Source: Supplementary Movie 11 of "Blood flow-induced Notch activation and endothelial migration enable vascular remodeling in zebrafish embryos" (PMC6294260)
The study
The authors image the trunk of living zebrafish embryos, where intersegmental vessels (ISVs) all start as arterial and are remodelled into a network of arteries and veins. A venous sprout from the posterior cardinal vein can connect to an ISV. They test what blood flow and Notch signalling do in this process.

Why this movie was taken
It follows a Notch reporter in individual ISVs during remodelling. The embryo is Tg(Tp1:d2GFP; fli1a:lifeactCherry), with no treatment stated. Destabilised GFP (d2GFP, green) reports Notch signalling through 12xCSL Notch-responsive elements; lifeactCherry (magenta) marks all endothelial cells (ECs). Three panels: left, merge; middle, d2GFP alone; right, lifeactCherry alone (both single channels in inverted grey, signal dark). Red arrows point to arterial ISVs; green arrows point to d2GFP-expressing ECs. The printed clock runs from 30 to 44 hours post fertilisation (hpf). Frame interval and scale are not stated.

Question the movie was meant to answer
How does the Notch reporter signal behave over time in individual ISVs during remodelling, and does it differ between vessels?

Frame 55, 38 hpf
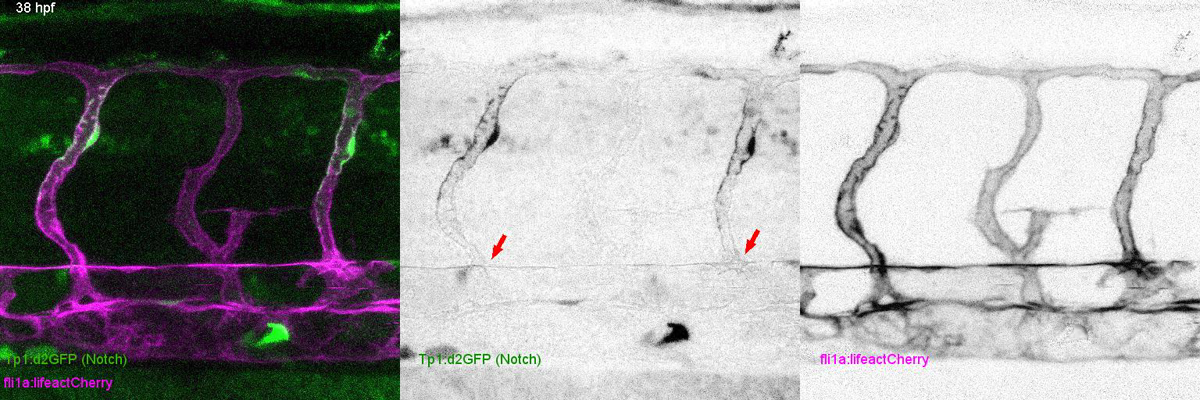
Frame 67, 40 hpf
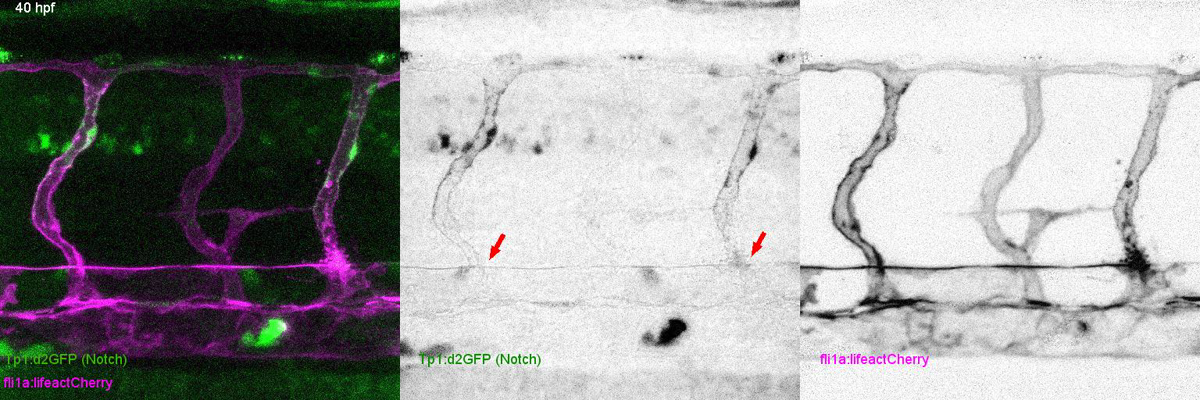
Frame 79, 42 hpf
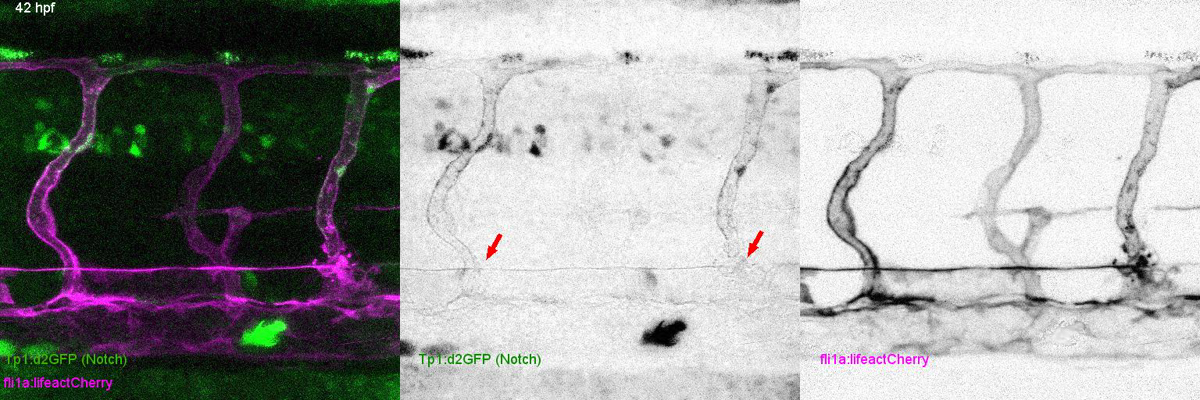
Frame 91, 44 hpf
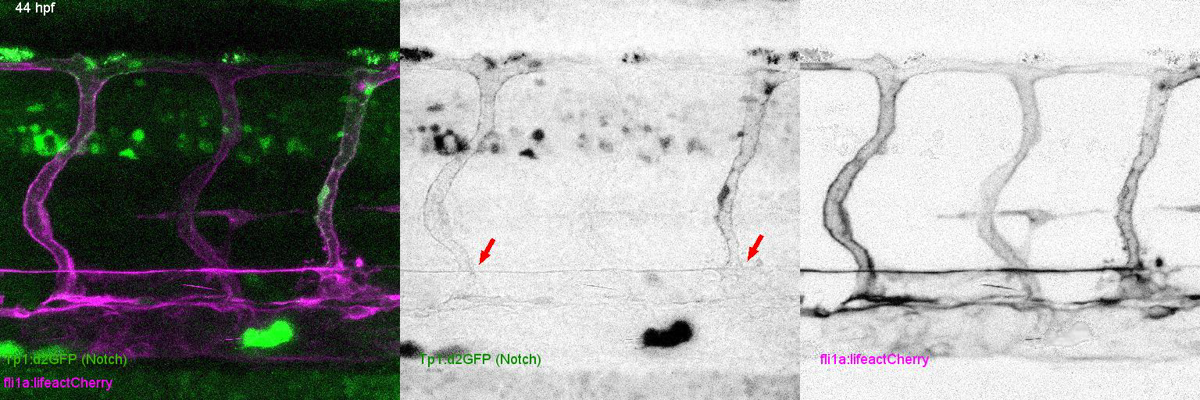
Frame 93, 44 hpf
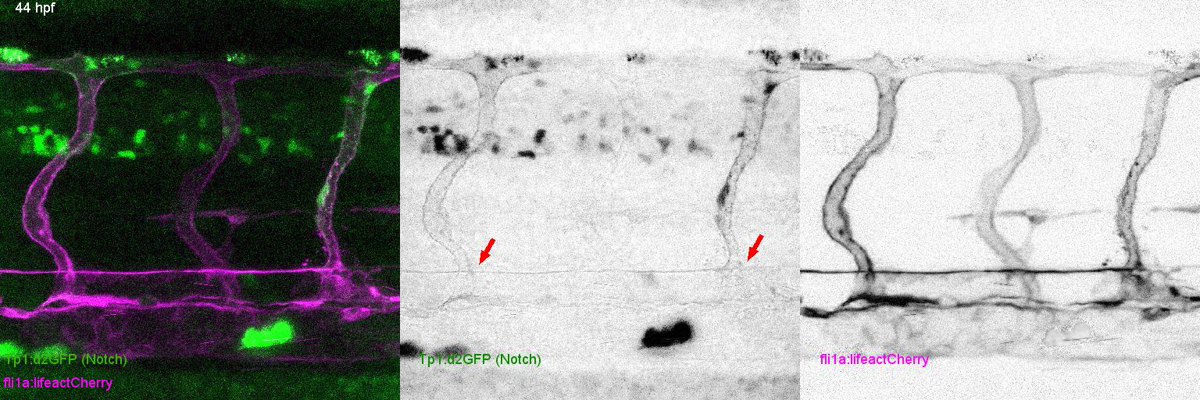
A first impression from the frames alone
The Notch-positive cell moves ventrally in two steps, beginning just after the root blebs. Seen: the cell stays near one level for hours, lies clearly lower at frame 71 than at frame 69, holds that level through about frame 82, then advances again and brightens to frame 91. The first step follows root condensation by only a few frames. Inference: losing a ventral cell could open space or change tension or flow, so a dorsal neighbour moves to fill in. The abrupt first step could instead be a handover, with one positive cell fading as another lights up lower down. The study is reported to show little arterial cell migration in arterial ISVs, so the exception matters.

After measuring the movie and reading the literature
Notch-active artery cell slides down its vessel
In one zebrafish trunk artery, a Notch-active wall cell slid downwards in two bursts about an hour after the vessel's base broke into fragments, but 3 of 5 other such cells tracked also moved down without such a breakdown, so a causal link is not shown.

The tests a causal claim needs (root ablation, nuclear and junction labels, flow) cannot be run on this movie. What follows is one vessel and one cell.

Zebrafish intersegmental arteries carry blood upwards from the aorta. In the right artery of Movie 11, a Notch-positive cell stays within about 10 px for roughly 50 frames, moves 16 px at frames 69-71, pauses at frames 74-82, and descends another 22 px by frame 93 while crossing from the right wall to the left. Vessel landmarks do not jump. An elongated intermediate at frame 70 and a single body throughout favour one cell over a handover, without a nuclear marker to prove it.

By eye, the root darkens and sheds beads from frames 63-66, about an hour earlier on my inferred timing. It resembles endothelial cell death, which is untested. My counts did not support a sharp onset: saturated pixels did not rise, and spot counts were as high in intact roots. Of five arterial roots viewed, only this one fragments by eye.

Is root loss needed? Three of five other Notch-positive cells tracked moved down without root collapse: one in the left artery of this movie and two in Movie 10. In Movie 9 one went down and came back, and one stayed. These controls are imperfect. The left-artery track starts as its reporter switches on; Movie 10 carries red puncta before and during the movement. Against my reading, the frame 69-71 step is the largest of the six tracks relative to vessel height, about 8% against 4-6%. Against the trigger, the cell had already shifted 9 px ventrally at frames 52-59 and then paused while debris cleared.

The paper says it found no evidence of migration in arterial ISVs, from an 80-minute sequence and photoconversion of whole vessels, which cannot show cells sliding inside them. Its Fig 5c shows this cell high at 36 hpf and lower at 46 hpf, without comment, and Fig 6h plots mostly upstream polarity. Geudens 2019, the nearest paper opened, already reports arterial ISV cells staying put or moving slightly ventrally, mostly polarised against flow.

Ventral movement of arterial ISV cells is therefore known, and this is a new case. What is left as new is the burst timing after root fragmentation, seen in 1 of 1 fragmenting vessel, with cause untested; I give the causal reading about 0.15.

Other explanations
1. Root cell loss opens space or changes tension and releases the neighbour (about 25%). For: order, about 1 h lag, largest height-scaled step of 6 tracks, direction. Against: n = 1; 3 of 5 other cells moved without root collapse; the cell sits about 100 px above the root; plateau at f74-82 while debris clears; earlier 9 px ventral shift.
2. Handover between two cells (about 8%). For: destabilised reporter, no nuclear marker, wall switch at f84-85. Against: one body, intermediate shape at f70.
3. Common cause such as imaging stress or altered flow (about 5%). Flow not recorded; untested.
4. Drift or tissue growth (about 2%). Against: checks.
Soma sliding within fixed junctions is a variant of the best explanation and cannot be separated here.

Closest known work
PMC6737902 (Geudens 2019, opened by keyword) is nearest. Same vessels and similar stages; 67 cells in 12 aISVs stayed put or moved slightly ventrally; 60% ventrally polarised; NICD cells migrate ventrally. Left as new: a burst-like single-cell descent in a Notch reporter line, in one vessel, about 1 h after root fragmentation; the passages read do not describe it.
PMC6294260 (source, opened): upstream polarity, but migration in arterial ISVs denied.
Abstracts only: PMC3795766 and PMC4401649 (EC rearrangement in pruning), PMC6031709 (EC apoptosis in zebrafish brain vessel pruning) and PMC8918813 (EC migration from veins towards arteries), a check. Rochon 2016 on Alk1 was seen only as a citation.

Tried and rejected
Handover: no two-spot frame. Drift: too small and slow. Saturated-red count and compact-spot count as root-onset markers: neither separates the fragmenting root from intact ones. A red count in the Movie 9 right root rose 0 to 151 with no fragments visible, so darkening alone is not evidence of collapse. A check's simpler tracker was noisier and gave different single steps. My first report counted Movie 9 as a repeat and called Movie 10 fragment-free; both are corrected here. Three literature searches found no match for neighbours filling a gap in ISVs.

